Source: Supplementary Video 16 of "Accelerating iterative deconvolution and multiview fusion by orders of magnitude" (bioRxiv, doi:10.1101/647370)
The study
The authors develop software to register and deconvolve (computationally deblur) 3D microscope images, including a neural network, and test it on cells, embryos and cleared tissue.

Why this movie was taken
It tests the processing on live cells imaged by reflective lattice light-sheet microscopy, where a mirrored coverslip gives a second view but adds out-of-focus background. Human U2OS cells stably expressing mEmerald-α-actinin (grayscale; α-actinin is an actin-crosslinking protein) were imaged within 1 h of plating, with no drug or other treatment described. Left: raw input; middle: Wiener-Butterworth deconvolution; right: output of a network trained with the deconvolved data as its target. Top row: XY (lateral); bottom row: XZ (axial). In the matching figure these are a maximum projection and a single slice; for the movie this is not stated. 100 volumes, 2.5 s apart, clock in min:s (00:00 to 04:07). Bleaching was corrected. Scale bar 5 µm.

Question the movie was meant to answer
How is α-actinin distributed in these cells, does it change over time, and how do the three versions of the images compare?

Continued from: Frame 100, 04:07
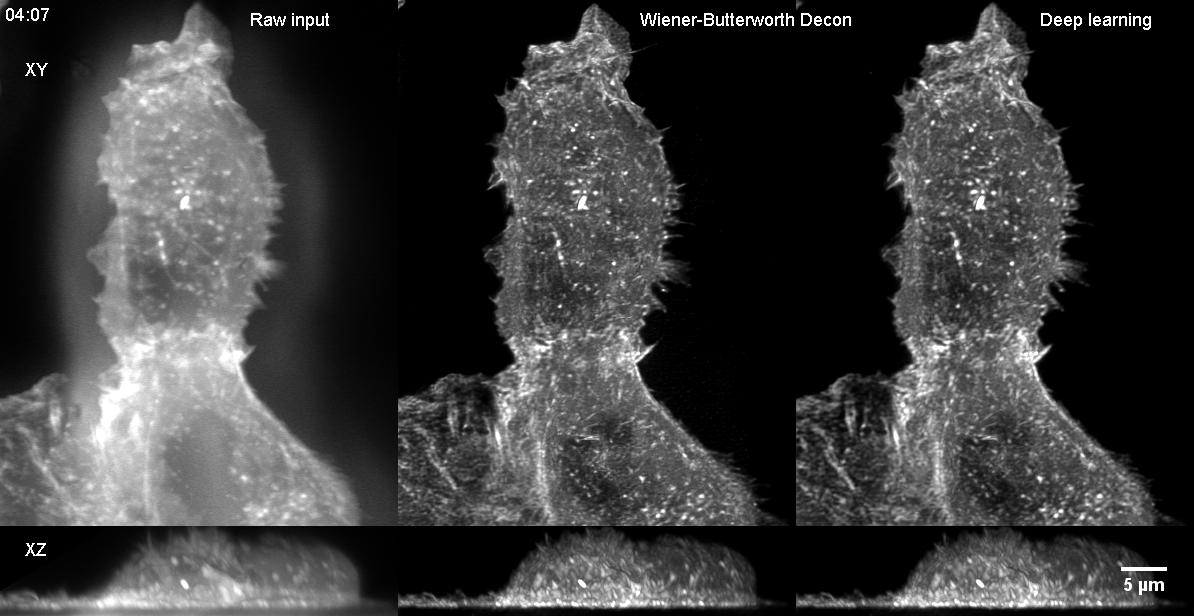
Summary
Α-Actinin crosslinks actin wherever these recently plated cells build cortex, protrusions or bundles, so its changing pattern follows that remodelling. The elongated body's tip and flanks repeatedly swell, wrinkle and collapse within tens of seconds. Rounded lobes that gain α-actinin as they shrink (00:00–01:07) fit blebbing, probably driven by myosin pressure and cortical contraction, as known from other cells. Angular, rib-supported sheets also grow and withdraw: beside the tip (growing to 00:40, shrinking after 01:05), on the free-flank side near the tip (growing to 01:12, folded by 01:25) and on the flat-sheet side (growing 01:37–02:15, collapsing after 02:40). Actin polymerisation followed by folding into ruffles is the probable cause.

At the waist, α-actinin gathers into a row by 02:07, peaks near 03:12 and fragments by 04:07. Its brightest part matches the layer at the glass in XZ, so a transient basal margin or adhesion-linked assembly fits better than a dorsal fold or a lasting contact. As it fades, signal builds up where the broader body meets the flat sheet and lasts to the end. The broader body's free flank withdraws by about 6 µm at one level, re-extending briefly nearer the field edge, and becomes steeper in XZ. The footprint in view falls by about 5%, so the cells rearrange without net spreading.

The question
The movie clearly shows where α-actinin is and that it changes: it marks margins, spikes, ruffles, interior foci and bundles in the flat sheet. Frames at 00:00, 00:45 and 02:07 show margin turnover, and 02:07, 03:12 and 04:07 show the waist row rise and fall. Because bleaching was corrected, overall brightness cannot report total protein.

The image comparison is answered partly. Raw haze hides fine structure, while both processed versions reveal nearly the same foci, spikes and filaments in XY and XZ. Large foci and margin bundles can also be found in the raw view. The long filament over the presumed nucleus cannot, and only the core of the later star can. Agreement between the processed views shows that the network reproduces its training target, not that every fine detail is real.

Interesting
1. The largest focus stays about 2 µm above the basal layer throughout, in raw and processed XZ, while gliding about 1.7 µm toward the tip. It is therefore unlikely to be an adhesion to glass, and may be a cortical or internal actin node. Moderate confidence; co-image paxillin, F-actin and membrane in 3D, and measure turnover by photobleaching.

2. Blebs and rib-supported sheets alternate at the same tip, as lobes give way to sheets after 00:27 and again after 03:30. Other cells can also use both protrusions or switch between them (PMC3989058). Local balance between cortical contraction and actin polymerisation may decide which forms. Alternation is well supported, its cause is not; image membrane, actin and myosin, then inhibit myosin or Arp2/3 separately.

3. Over the presumed nucleus, a filament lengthens (by 01:07), folds (02:07), opens into a star-like array (02:40) and disperses (03:12). Similar-sized actin stars in adhering HeLa cells depend on Arp2/3 rather than myosin (PMC5316839), so an Arp2/3-built star is an alternative to contraction or surface folding. Low confidence, because most of it is visible only after processing; image the same region with less background using F-actin and nuclear markers, then inhibit Arp2/3 and myosin separately.

